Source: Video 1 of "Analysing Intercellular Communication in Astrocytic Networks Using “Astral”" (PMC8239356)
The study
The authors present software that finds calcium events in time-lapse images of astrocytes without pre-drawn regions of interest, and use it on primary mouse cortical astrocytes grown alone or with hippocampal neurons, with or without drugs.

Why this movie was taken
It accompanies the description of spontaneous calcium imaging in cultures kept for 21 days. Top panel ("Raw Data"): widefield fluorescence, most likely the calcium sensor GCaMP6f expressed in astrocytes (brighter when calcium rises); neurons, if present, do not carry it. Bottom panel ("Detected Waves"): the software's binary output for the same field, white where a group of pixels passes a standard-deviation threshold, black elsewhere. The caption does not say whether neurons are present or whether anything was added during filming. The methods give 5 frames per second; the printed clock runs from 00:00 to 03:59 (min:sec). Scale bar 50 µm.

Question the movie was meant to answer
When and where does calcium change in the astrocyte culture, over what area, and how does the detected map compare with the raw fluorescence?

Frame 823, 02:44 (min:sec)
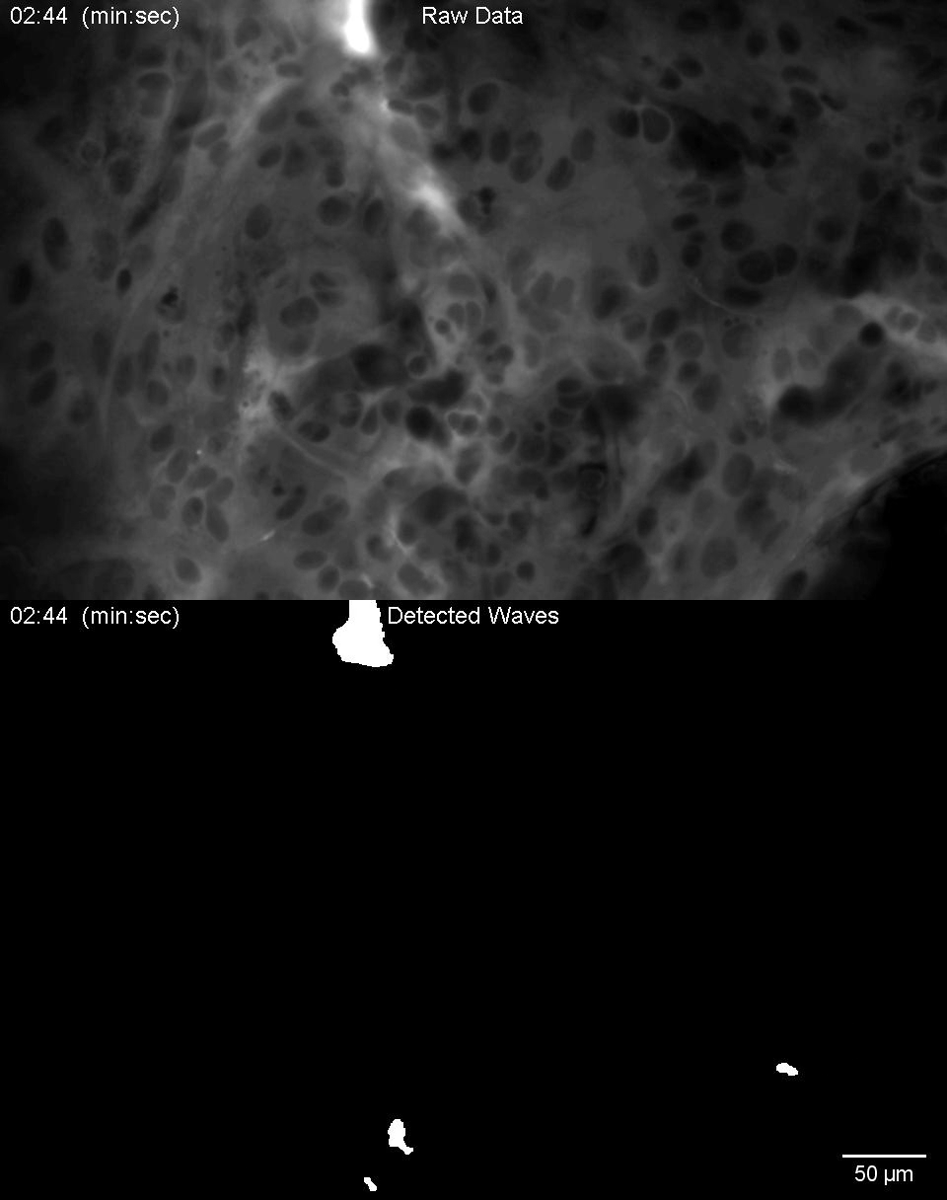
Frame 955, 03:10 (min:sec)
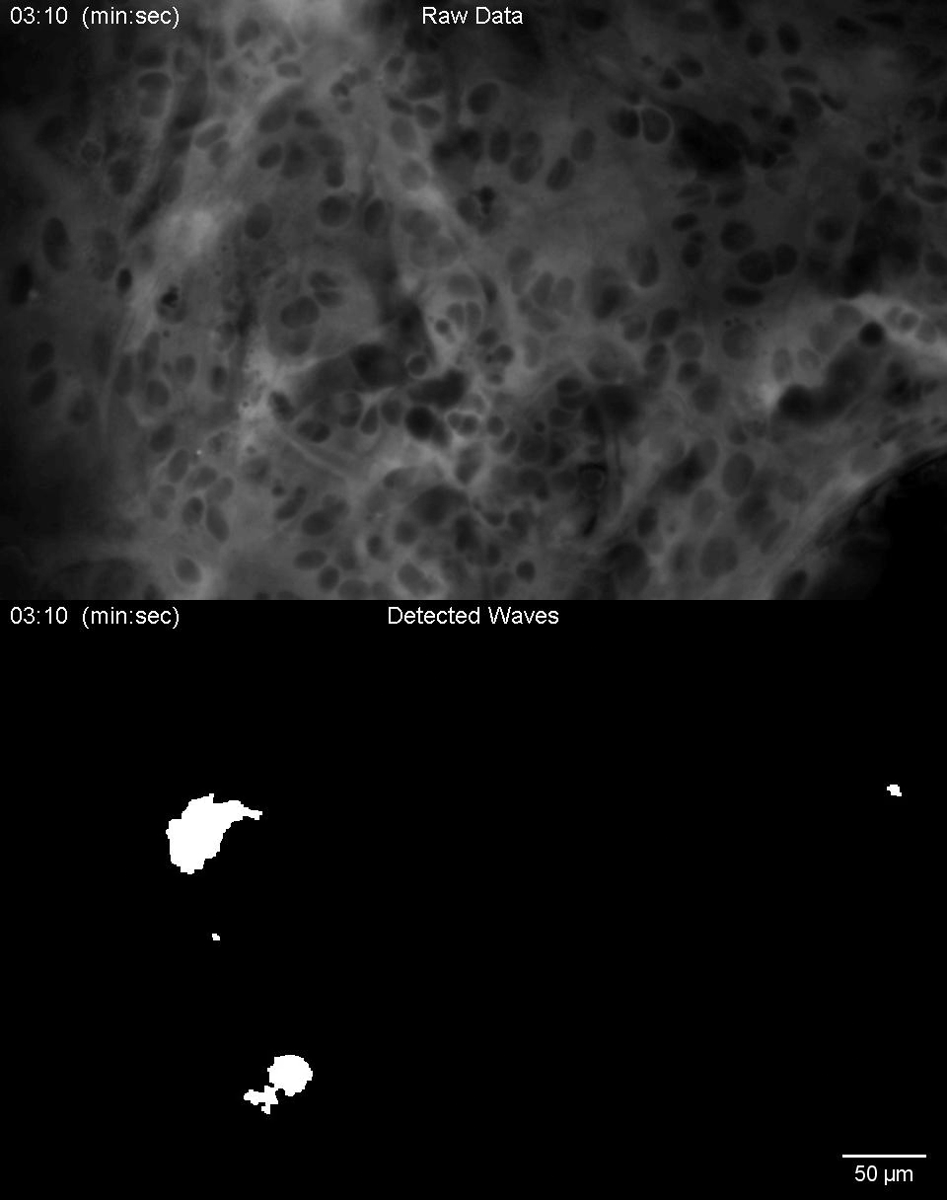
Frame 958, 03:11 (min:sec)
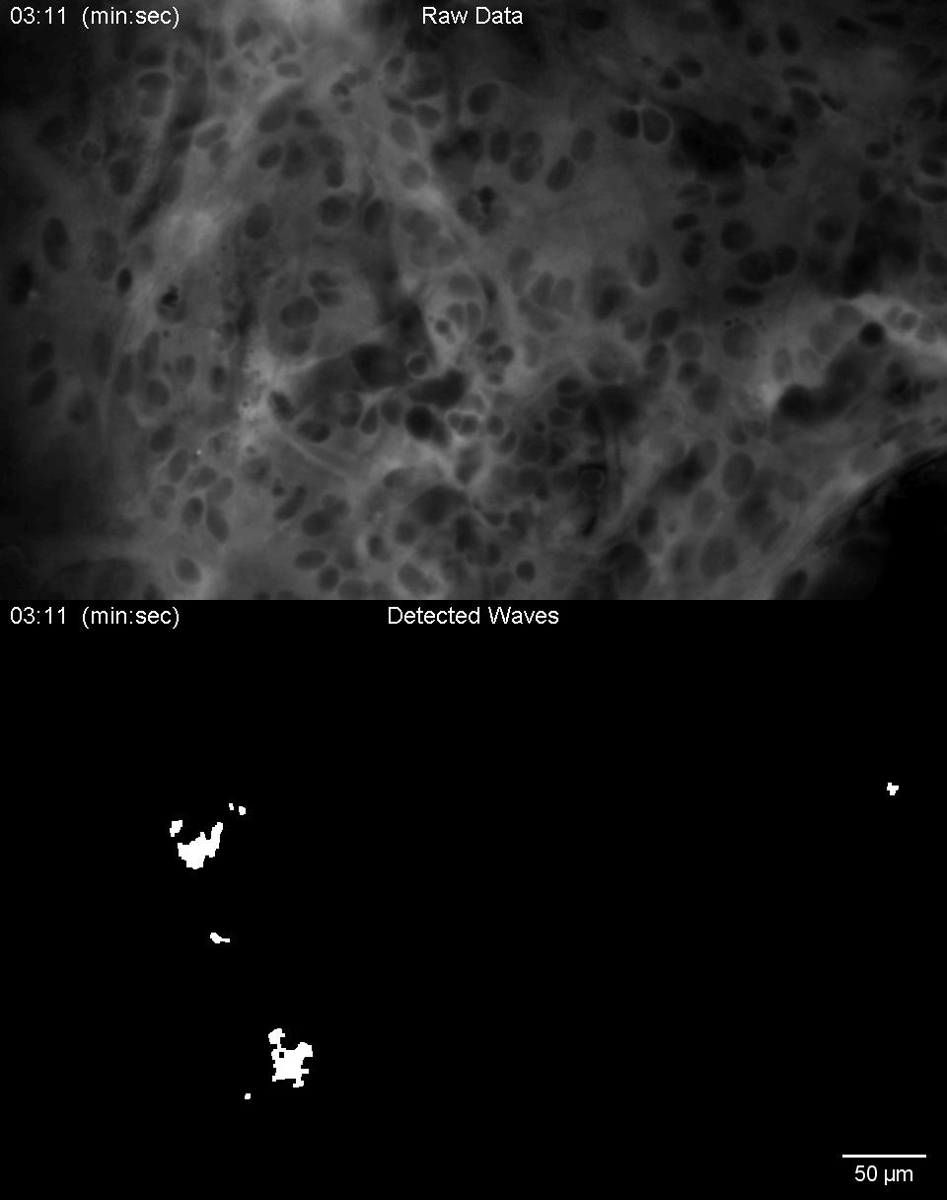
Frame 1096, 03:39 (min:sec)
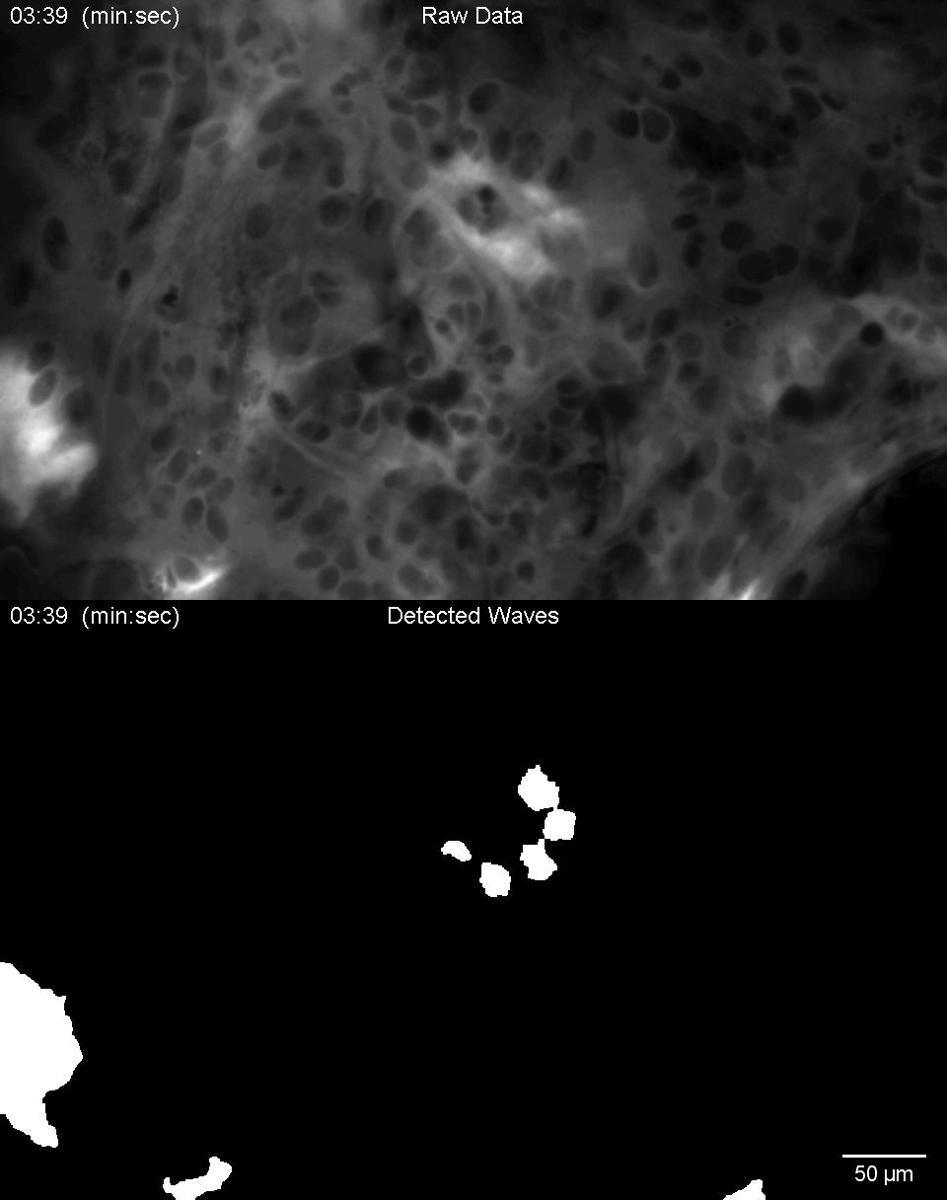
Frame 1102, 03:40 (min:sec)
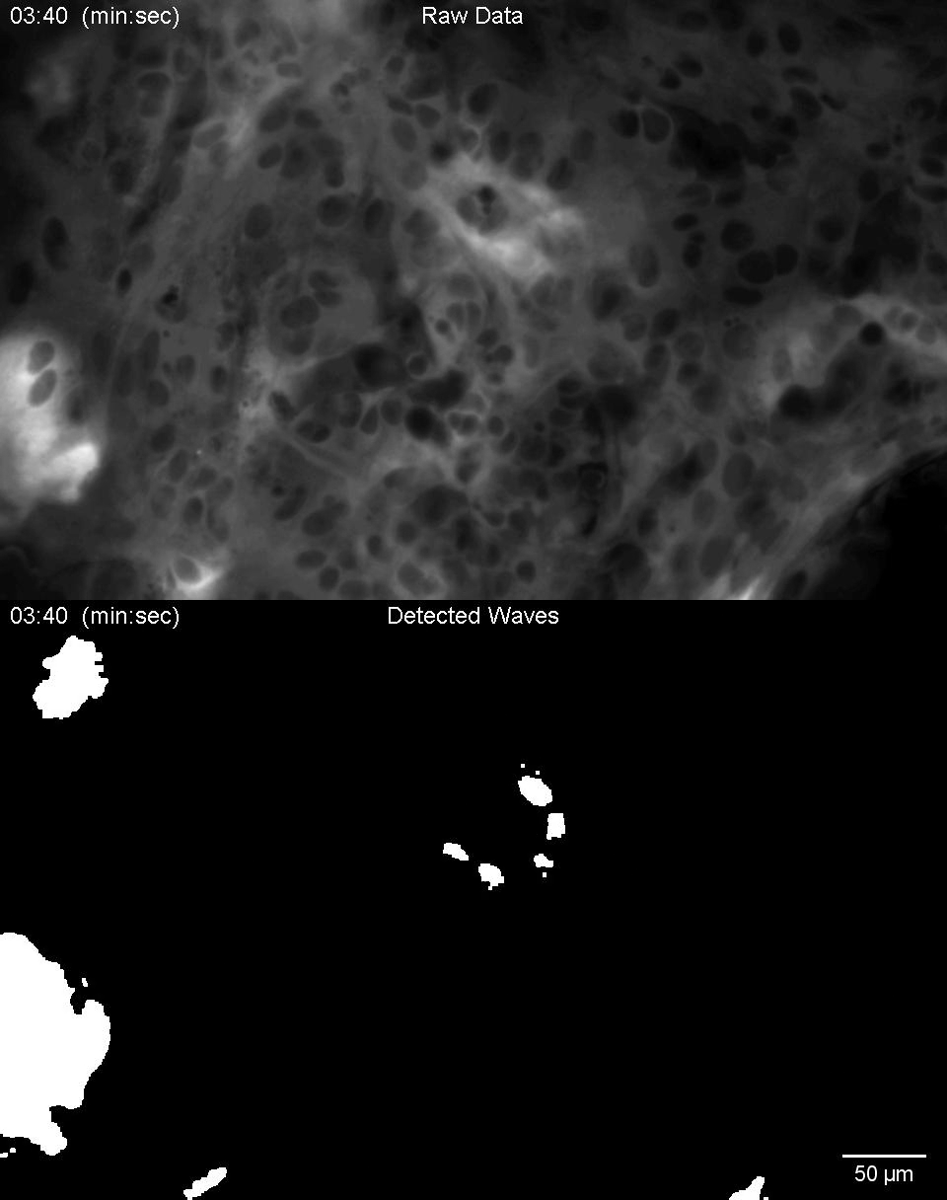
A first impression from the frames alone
One band pulses every 5-6 s for a while and later loads calcium into adjacent cells, like a local pacemaker. Seen: weak spots at 83 and 111 s lie where the band activates at 157 s. It peaks at about 161, 167, 172, 178 and 182 s, then cytoplasm ringing neighbouring nuclei fills at 207 s and more strongly and widely by 215-219 s, and the strip brightens again at the end. No other site shows so regular a train. Known: IP3-receptor release and SERCA refilling can oscillate. Inference: repeated pulses may accumulate IP3 or prime coupled neighbours until they respond, so the later, larger event would be an integrated output. Five peaks are too few to establish a stable period.

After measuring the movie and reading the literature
Pulsing astrocyte band: driver of neighbours not shown
One patch of cultured astrocyte cytoplasm really does flash every 4-6 seconds for a while, but of five occasions when the tissue beside it lit up, the patch led twice, the neighbour led twice and once they tied, so the patch is not shown to be a pacemaker for its neighbour.

What is missing comes first. No drug, label or uncaging was applied at this site, so cause cannot be tested here, and there is only one band and one neighbour. The test that could be run, the order of firing, came out mixed.

The pulsing is real. A band of astrocyte cytoplasm ignites at 157 s and peaks near 160.5, 167, 172, 178 and 182 s, far above noise. Drift is under 1 px, and removing the movie's brightness normalisation leaves the pulses. Smaller peaks continue to about 218 s, and autocorrelation is weak, so this is a decaying burst with 4-6 s intervals, not a clock. Its origin is favoured, not fixed: onset is later with distance from one focus for pulses 1, 4 and 5, weakly for 3, and not for 2.

Does the band fire its neighbour? Five events entered the zone around the dark nucleus. In two (157 and 177 s) the band led, but only the near edge responded, and that edge may belong to the same cell. In two (194 and 205 s) the ring zone led. At 205 s the ring's interior and far side rose first, its near side 1.0-1.5 s later, the band's edge at 207.5 s and the focus at 208.3 s. The fifth and largest event (211 s) was a tie: focus 210.9 s, ring interior 211.0 s, less than one frame step apart. The orders survived changes of region size, smoothing and gain.

Several measurements favour the first reader. In the 211 s event, activity over the whole area was later with distance from the band (rho +0.63). A weak left-band peak at 205.2 s coincides with the ring's start, and the band had not returned to baseline. Against it, the area of successive pulses did not grow steadily: 4574, 1323, 2818, 5260, 1507 um2. A distant site rose near the ring's times twice, so shared input remains open.

Video 2 has a similar pulsing site, with no clear drive of 4 nearby sites, one of which fired before it. Figure 4 plots repeating pulses without comment. The other figures and the text do not show this site. Slower pacemaker-like astrocyte oscillations are published, and pulsating waves from a driven cell have been modelled.

Conclusion: a transient local oscillator of a known kind. One-way loading of the neighbour is not supported: the band led 2 of 5 times. Mechanism is inference.

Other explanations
A. Local pacemaker loads the neighbour by summed pulses (first reader): 0.13. For: band first in 2 of 5 events; rho +0.63 in the 211 s event; the neighbour's biggest rise comes after the train. Against: ring first in 2 of 5 and tie in 1 of 5; in the 205 s event rho is -0.54; pulse area (rise above 15 grey levels) does not build up: 4574, 1323, 2818, 5260, 1507 um2 for pulses 1-5, then 57, 599 and 919, the last mostly in the neighbour zone.
B. Shared drive (neurons, transmitter, ATP): 0.14. For: a site at (685,285), about 120 um away, rises (10% point) at 194.0 and 204.4 s, near the ring's lower side at 193.2 and 205.6 s, so 2 of 2 events match, but the pairing was chosen after looking and the order of the two sites reverses between events. The movie is cited in the co-culture passage. Against: TTX left event incidence unchanged in the source.
C. Overlapping cells or processes mixed in widefield as the whole account: 0.06. For: origins move between pulses; a thin fibre over the band lights separately from 206.8 s.
D. Drift, focus or brightness artefact: 0.02. Against: checks.

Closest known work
Nearest: PMC3342170 (opened), regular 'pacemaker' type oscillations in NT2-derived astrocytes, shown by autocorrelation, mean interval 93 s. Same: repeated spontaneous pulses in cultured astrocytes. Different: period, cell source, no claim about loading a neighbour. What is left as new is small: a decaying train with 4-6 s intervals in mouse cortical astrocytes, 1 site here plus 1 in Video 2.
Others opened: PMC3706728, model of local nucleation with stochastic intervals; PMC2928752, model of a driven cell sending pulsating waves, closest to the pacemaker idea; PMC5648524, rhythmic brainstem astrocytes at 1.1 cycles/min; PMC9364045, astrocyte line at 0.033 Hz; PMC5640625, mechanically started waves at 22.6 um/s; PMC9856934, few cultured astrocytes oscillating at tens of mHz. These were read by keyword passages, not in full. None of those passages describes a 4-6 s train; seven searches of openly licensed papers cannot exclude one.

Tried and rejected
Uniqueness: no other site in this movie had a run of 5 or more peaks 3-10 s apart, except 2 blocks beside the band; Video 2 has one at (192,280), while several other Video 2 hits are dim noise. First onset map gave impossible times from parabolic interpolation and was replaced by half-rise times. Recruitment growing with pulse number: not monotonic. Video 2 driving test: cross-correlation of the oscillator with 4 nearby sites over lags of +/-4 s gave r 0.09, 0.16, 0.08 and 0.37, the 0.16 and 0.37 at the edges of the scan, so no clear drive; the (220,280) site peaked at 13.2 s, before the oscillator's first at 23.6 s. Low r does not exclude rare loading. Common drive from the far-right site: 2 coincidences, inconclusive. Adenosine addition, as in Figure 4 at about 3.5 min: the events here are local and the caption states no addition, so not adopted, though not excluded. Withdrawn from my first draft: that the band was near baseline when the ring fired, and that the band does not lead at all.

